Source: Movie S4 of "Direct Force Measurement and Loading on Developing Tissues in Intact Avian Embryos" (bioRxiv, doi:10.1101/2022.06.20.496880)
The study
The authors built tissue force microscopy (TiFM), in which a thin vertical cantilever probe is inserted into a living early chicken embryo while a microscope tracks its tip. A feedback loop lets them measure small tissue forces or apply a constant force.

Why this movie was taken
It is a force-loading experiment. A GFP-transgenic chicken embryo (stage HH10-12, cultured outside the egg at 37.5°C) is loaded with 200 nN through the probe, then unloaded by taking the probe out; the exact time of unloading is not stated. The force points from anterior to posterior, pulling on the axial tissues and pushing on the posterior progenitor domain. Single greyscale view, anterior to the top, showing the posterior body axis (somites, neural tube, presomitic mesoderm) and surrounding extraembryonic regions including the zona opaca. Brightness is GFP fluorescence from the tissue. The probe tip is a dark dot at the tail-end midline. Printed clock hh:mm, 00:00 to 05:25, about 5 min per frame. Scale bar 500 µm.

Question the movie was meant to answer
How, if at all, do the different tissues of the embryo and the insertion site change in shape or position during loading and after unloading?

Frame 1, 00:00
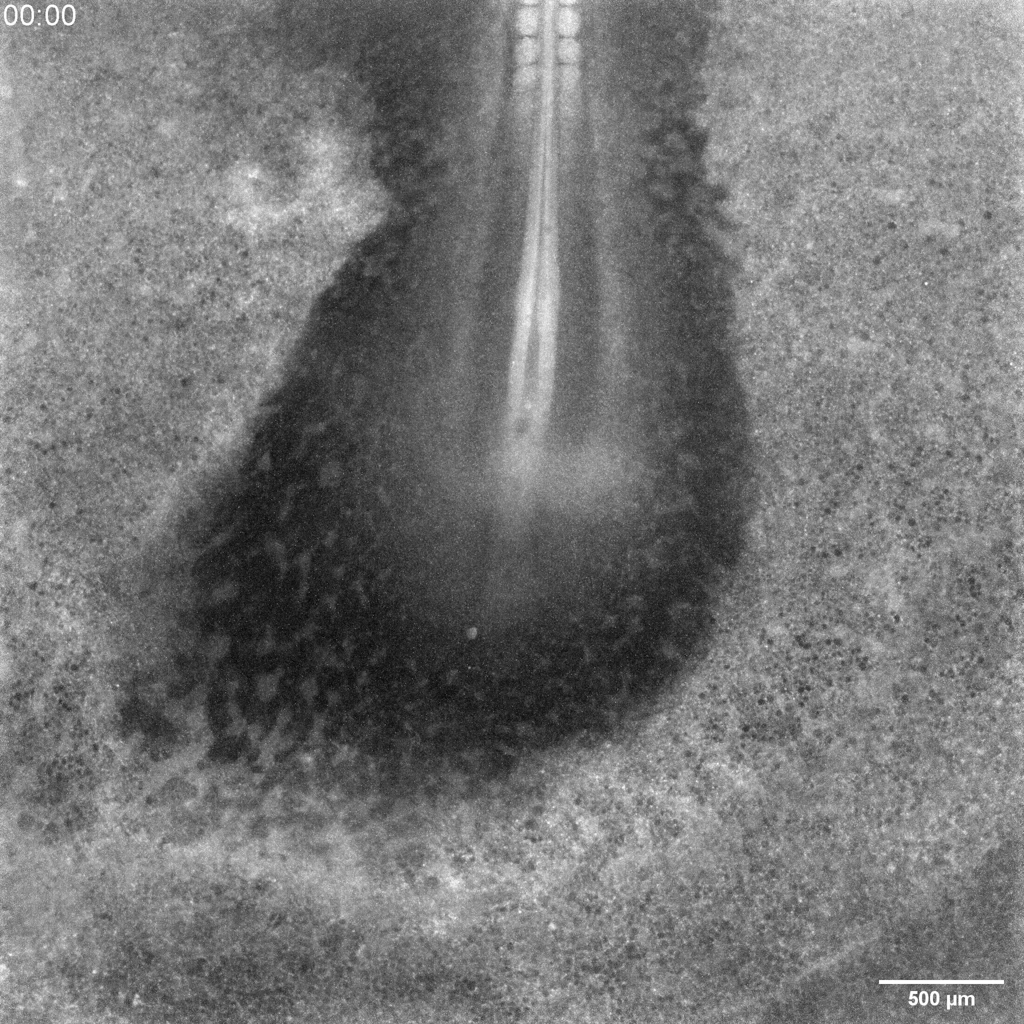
The chick embryo is lengthening its body from the tail end. Known from other work: progenitors around the node remnant and early tail bud feed cells into the neural tube, notochord and presomitic mesoderm (PSM), while somites bud from the front of the PSM. PSM cell motility and expansion are thought to help drive the axial tissues and progenitors posteriorly. The 200 nN load acts in that same direction, so it asks whether the tissues stretch elastically, flow, remodel or tear, and what persists once the force is gone.

At this starting point, the axis is continuous and organised. Paired somites have formed anteriorly, with roughly 1.4 mm of unsegmented PSM behind them, flanking the bright neural tissue. Its two bright bands probably mark the thick neural walls or folds. They run back to the progenitor region, where the probe sits as a small dark dot without an obvious tear. A faint midline trail behind it is probably residual primitive streak.

The thin area pellucida surrounds the axis, enclosed by the thicker, yolk-rich area opaca; patches near its posterior border may be early blood islands. The axis already bends slightly and the pellucida is lopsided, so neither can be attributed to loading from this single frame.

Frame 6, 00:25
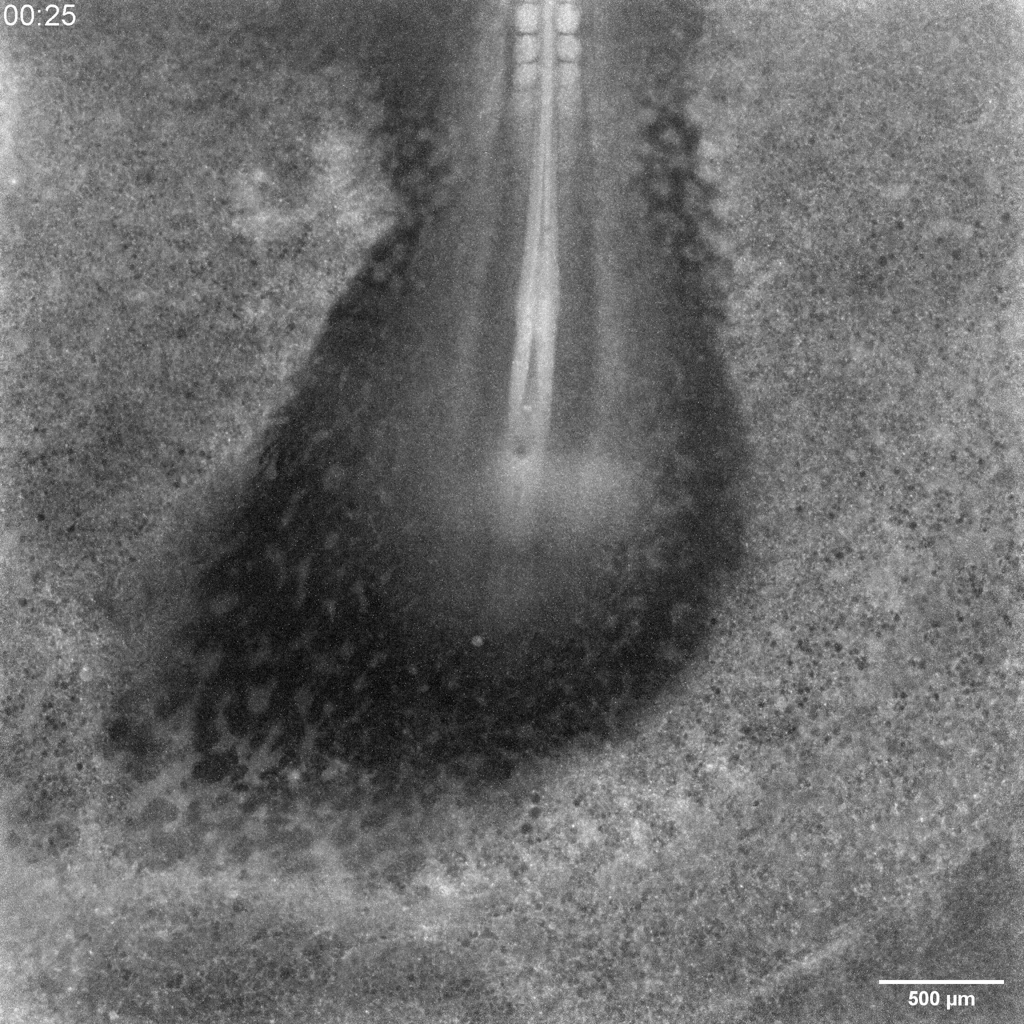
The posterior axis is yielding to the load, mostly near the probe. The probe has moved about 80 µm tailward in 25 min, while the somites further forward shift only about 10 µm, and in the opposite direction, so the intervening axis must have lengthened or the probe has slid within the tissue. It hardly moves in the first 5 min, jumps most between 00:05 and 00:15 and then slows, as expected if soft tissue first stretches and then creeps, though growth contributes too and this frame alone cannot separate the two.

A small bright spot between the neural folds stays almost still as the probe moves away from it, so deformation or slippage is concentrated just ahead of the probe. Pellucida cells beside and behind the progenitor region move far less, mostly under 20 µm, so little of the push has spread to them. The bright haze next to the probe shifts with it, but a similar straight-edged block accompanies the probe in another loaded embryo of this study and crosses onto extraembryonic tissue. It is therefore probably light from the probe holder and cannot show whether progenitors move or compress. No open tear is visible.

The area opaca borders edge inward on both sides of the PSM, by roughly 50 µm on one and 10-30 µm on the other, narrowing the pellucida. That could be normal reshaping or load-induced tension. The youngest somite also looks better defined, so segmentation probably continues.

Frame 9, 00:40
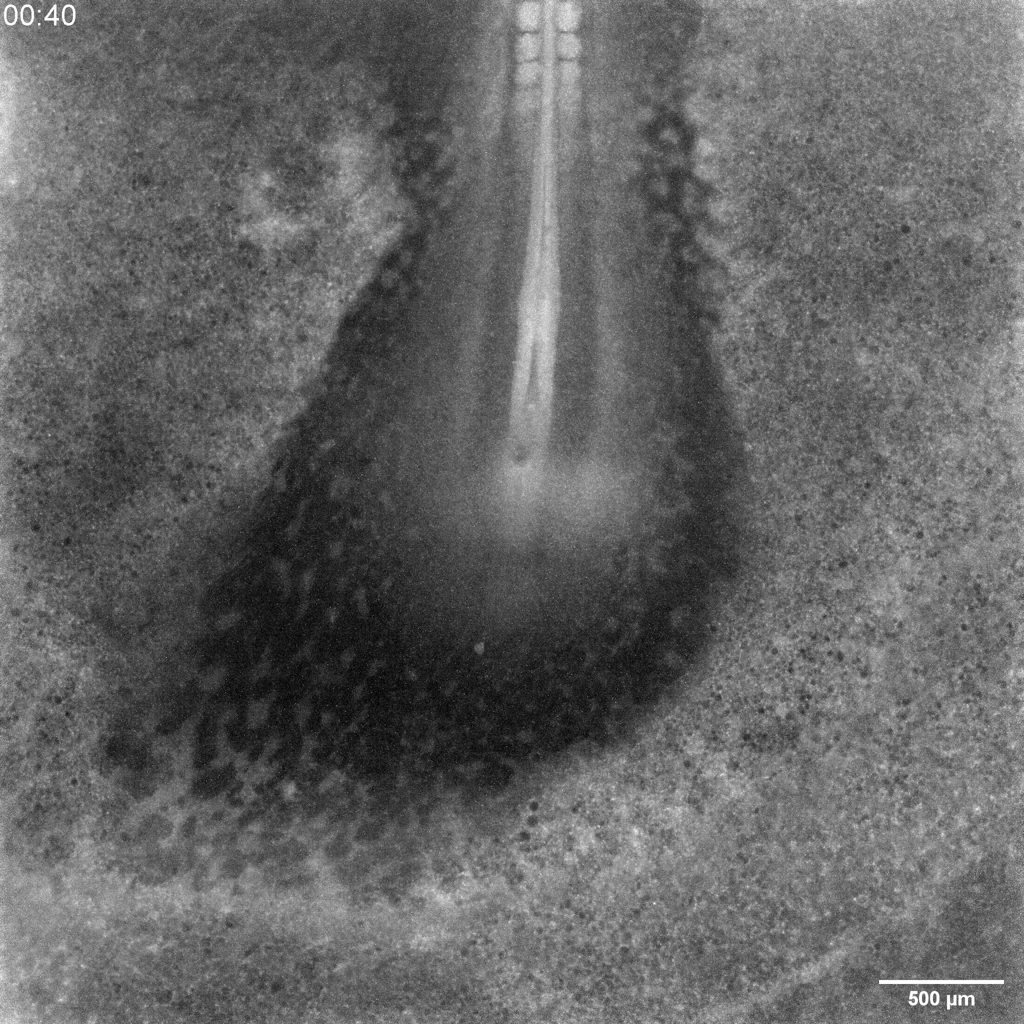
The tail end has settled into slower posterior creep. The probe advances about 30 µm in 15 min, well below the earlier average rate, while the somites stay put. At about 2 µm/min this is slow enough for ordinary elongation to contribute alongside viscous yielding.

The spot between the neural folds still does not follow, and its gap to the probe widens by a similar amount. Stretch or slippage therefore remains concentrated just ahead of the probe, with no obvious tear. Behind it, the speck, part of the posterior pellucida and the posterior area opaca border shift back by about 25 µm, but pellucida cells nearest the midline and beside the progenitor region move only about 10 µm. The posterior sheet is therefore moving unevenly, and some of its movement may be its own spreading rather than push from the probe.

The area opaca keeps closing toward the PSM on both sides, by about 40 µm on the side that led before and 15-20 µm on the other. Tension in the coupled extraembryonic sheet could draw it in, but normal narrowing of the pellucida could too.

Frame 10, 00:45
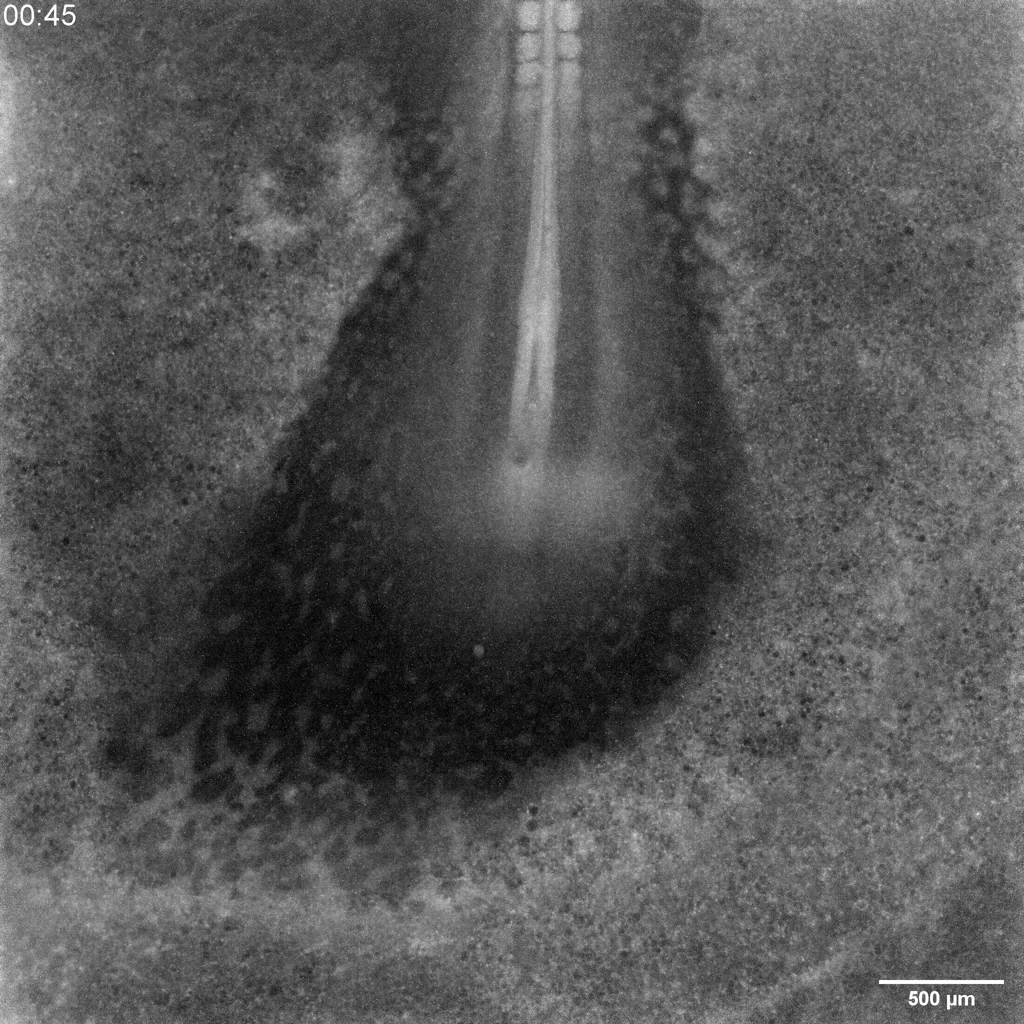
The posterior end keeps creeping slowly tailward, with no new mode of deformation. Over these 5 min the probe moves back only about 10 µm, still close to 2 µm/min. The somites and the spot between the neural folds hold nearly still, which argues against whole-field drift. The extra length is still being added, or slippage is still occurring, just ahead of the probe.

Behind the probe, a bright speck in the pellucida, the patchy network (probably early blood islands and vascular cell clusters) and the posterior area opaca border all move tailward by about 5-15 µm, the border most. Since the outermost tissue moves at least as much as tissue close to the probe, outward spreading of the extraembryonic sheet is a better explanation than push transmitted through the progenitors, though both may act.

The insertion site remains compact, without a visible tear, and no new somite boundary is clear.

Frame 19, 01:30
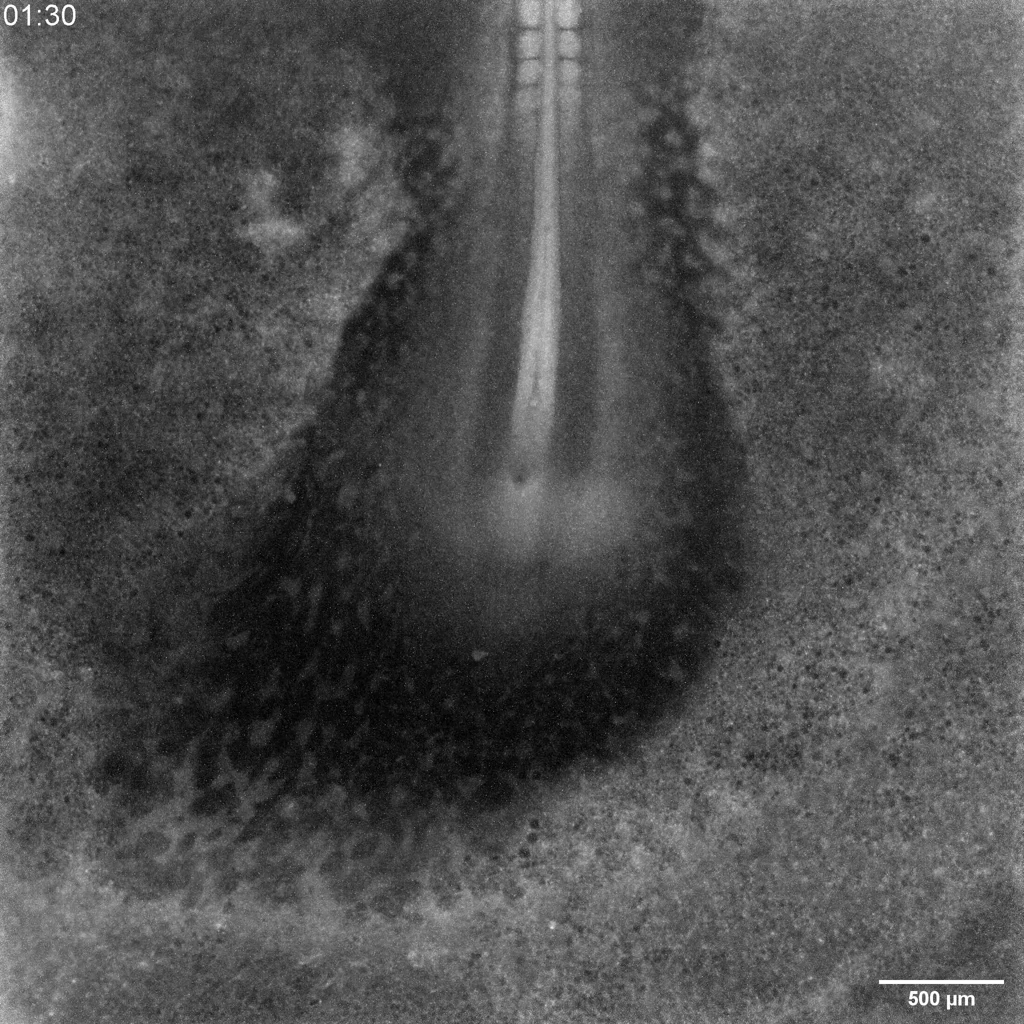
The posterior axis keeps lengthening under load. The probe moves about 75 µm tailward in 45 min (roughly 1.7 µm/min), while the somites and the spot between the neural folds stay put or edge slightly forward. The gap from spot to probe grows from about 220 to 300 µm with neural tissue still continuous across it, which favours stretch and growth over tearing, though slippage remains possible.

The neural folds draw together, reducing the groove between them to a thin slit over much of its length. Normal neural tube closure probably contributes, and axial tension could help: in embryos pulled along the axis the neural tissue also narrows (PMC11466625). A new somite pair seems to be separating from the PSM, so patterning continues.

Behind the probe, the speck moves only about 20 µm, midline pellucida cells about 30 µm and the posterior area opaca border about 45 µm. The probe is therefore closing on the tissue just behind it, which may be compressed, or be passed over if it lies in another layer. The area opaca continues closing in by about 20-30 µm on one side, while on the other it has stopped and begun to edge outward.

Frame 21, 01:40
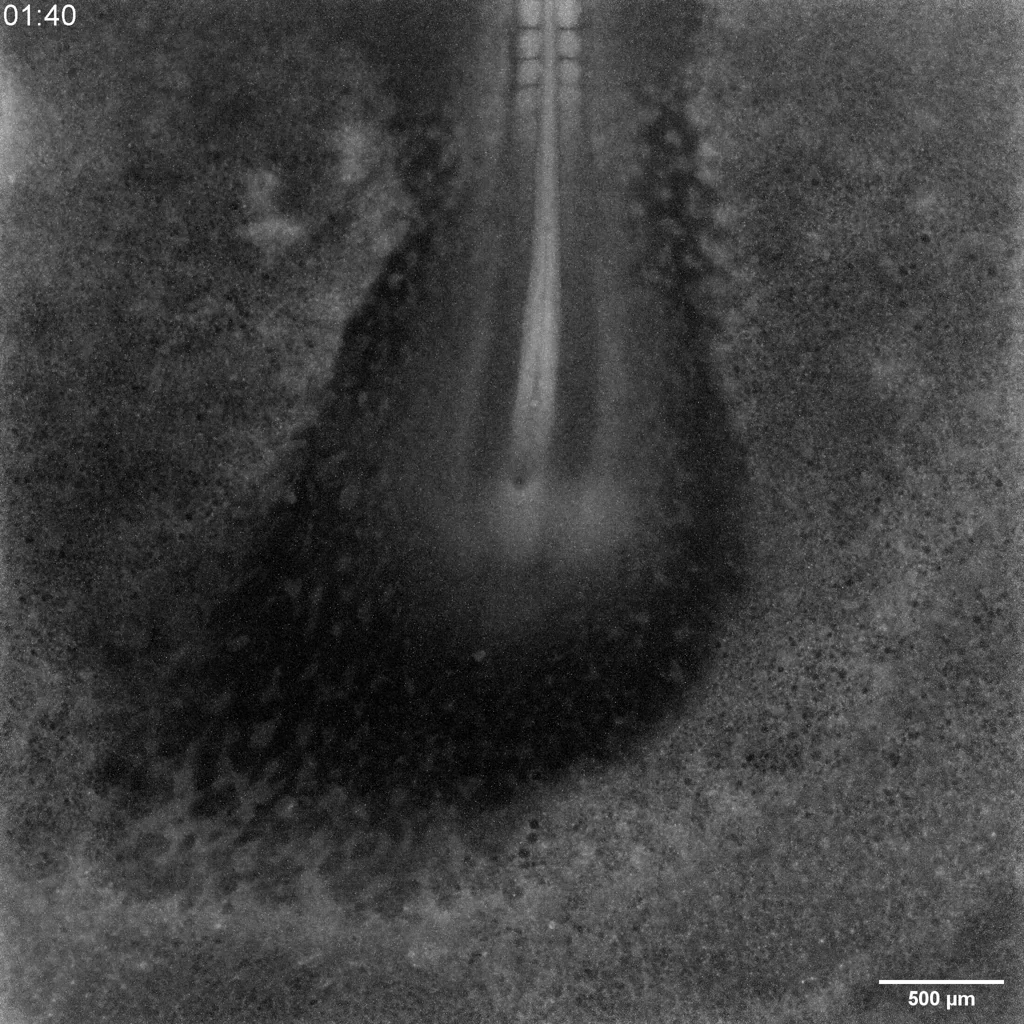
The loaded axis continues its slow posterior creep, with no change of regime. The probe moves about 15 µm tailward in 10 min, close to the previous rate, while the somites and the spot between the neural folds stay in place. The added length therefore still comes from the short stretch of neural and progenitor tissue just ahead of the probe. It remains continuous and the insertion site compact, consistent with viscous yielding plus ordinary elongation, although slippage through soft tissue is not excluded.

Behind the probe, the speck, the network of probable blood islands and the posterior area opaca border barely move. This supports the view that the probe is closing on tissue that is not being carried along at the same rate; whether the progenitors between them are compressed or slide past is unresolved.

The tail end looks fainter, but the whole field dims together, so this does not show GFP loss or tissue thinning. No new somite boundary is clear.

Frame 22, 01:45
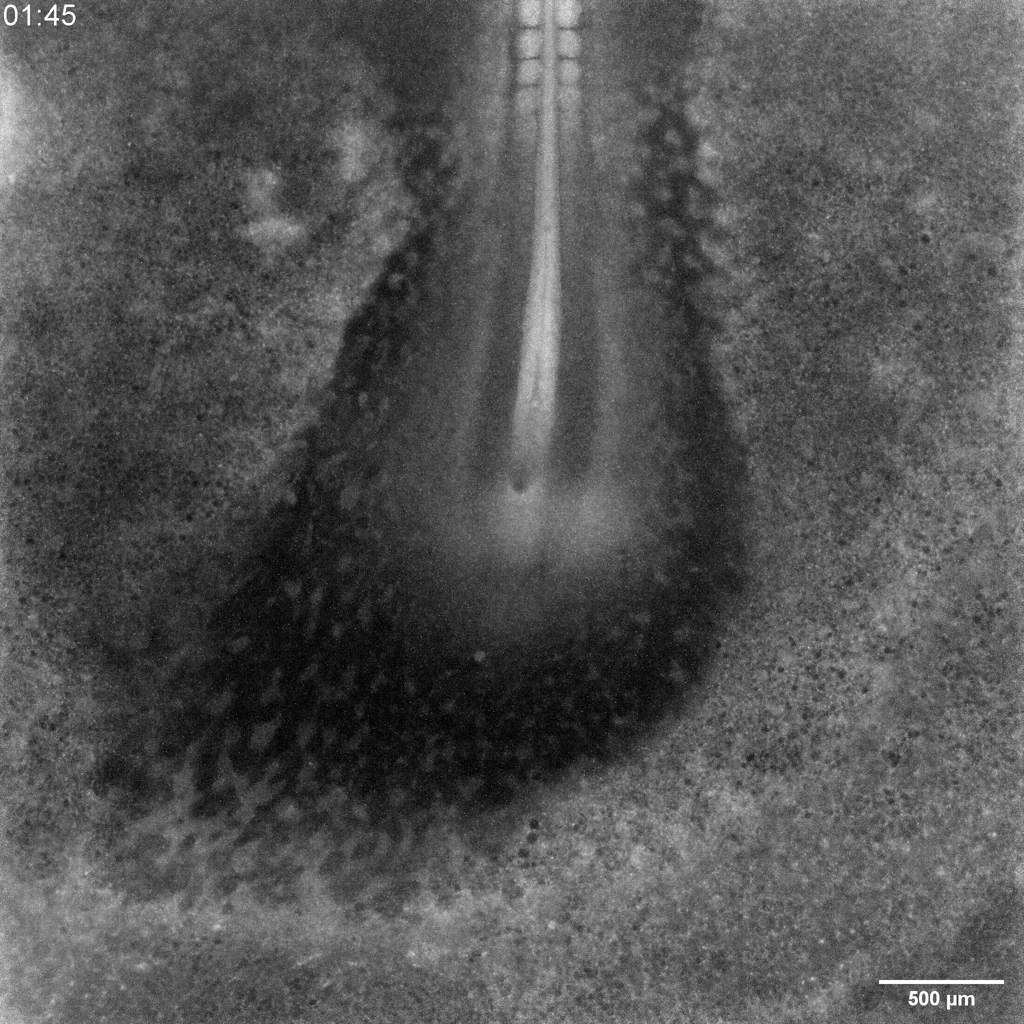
The loaded axis shows little new deformation away from the probe over these 5 min. The probe itself shifts tailward by about 15-25 µm, somewhat more than the earlier 10 µm per interval, so local yielding may be quickening, although one step cannot establish a new rate. The somites, the spot between the neural folds, the speck in the pellucida and the posterior area opaca border all hold position, so there is no sign of recoil or unloading.

The tail end and the probable blood-island clusters look brighter and more distinct, but the whole field brightens together. This reverses the dimming at 01:40, confirming that it reflected imaging rather than GFP loss or tissue thinning.

The dark insertion site looks slightly broader, with a crescent-like rim. The tissue may be opening a little around the probe, but the contrast change could produce the same look. Neural tissue ahead remains continuous, so no tear is established.

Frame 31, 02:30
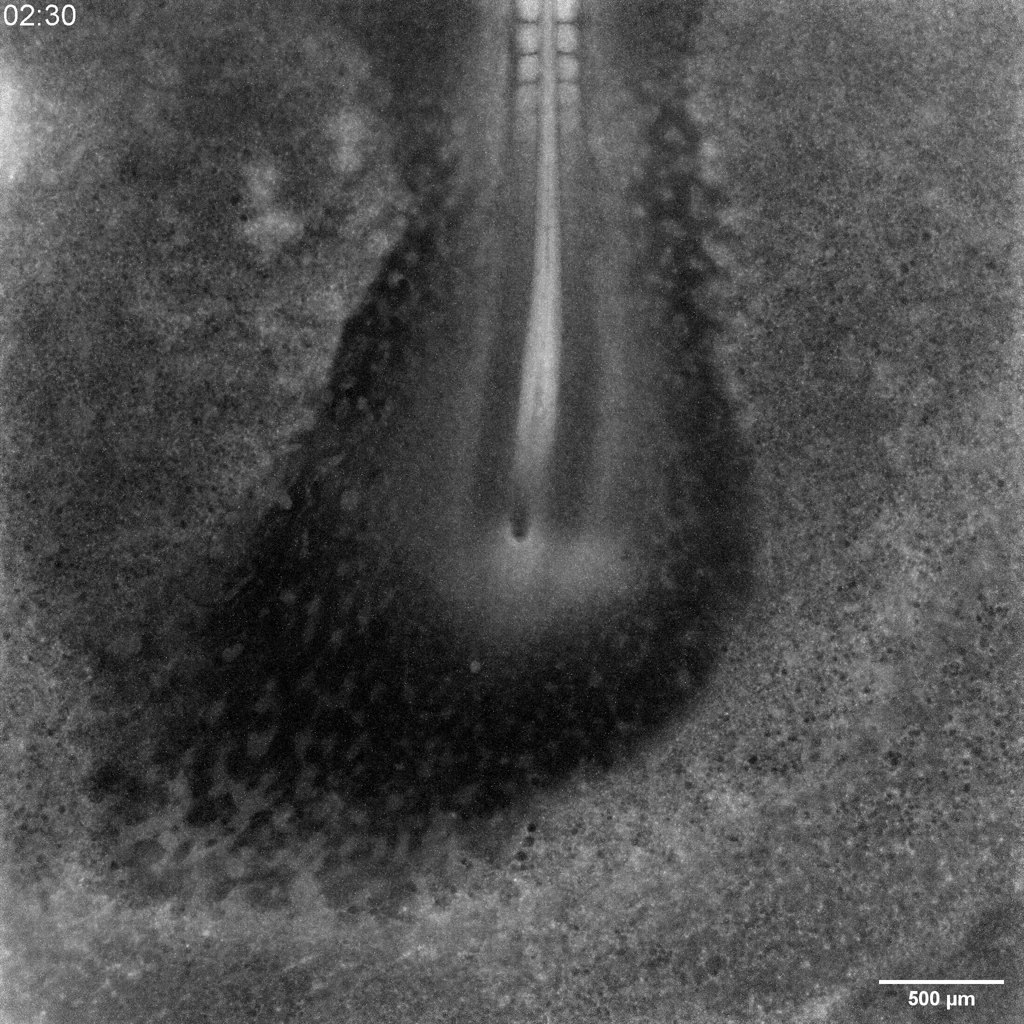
The posterior axis no longer creeps steadily but yields in bursts. The probe moves about 190 µm tailward in 45 min, in steps: roughly 70 µm in the first 10 min, a near-stall for about 25 min, then over 100 µm in the last 10 min. That final rate, around 10 µm/min, far exceeds the earlier creep, so growth alone cannot explain it. Under a nominally constant force, tissue resistance probably dropped suddenly, through local yielding or cells losing contact.

The surrounding tissue does not keep up. In the last 10 min pellucida cells beside and behind the tail end move only a few micrometres, and the spot between the neural folds is drawn tailward by about 20 µm, so most of the movement is local stretch, tearing or slippage, with a first sign that the neural tube is being pulled. Just ahead of the probe the neural end fades into a darker strip and the insertion site lengthens into a slit, consistent with thinning or an early tear. In chick embryos under excess tension, rupture also tends to begin in the posterior midline progenitor region or posterior paraxial mesoderm (PMC10241863).

The speck moves about 40 µm over the whole interval, and the somites shift about 20 µm forward. The youngest pair is more clearly separated, so segmentation continues. On both sides of the PSM the area opaca borders now edge outward by about 10-20 µm while the load is still on.

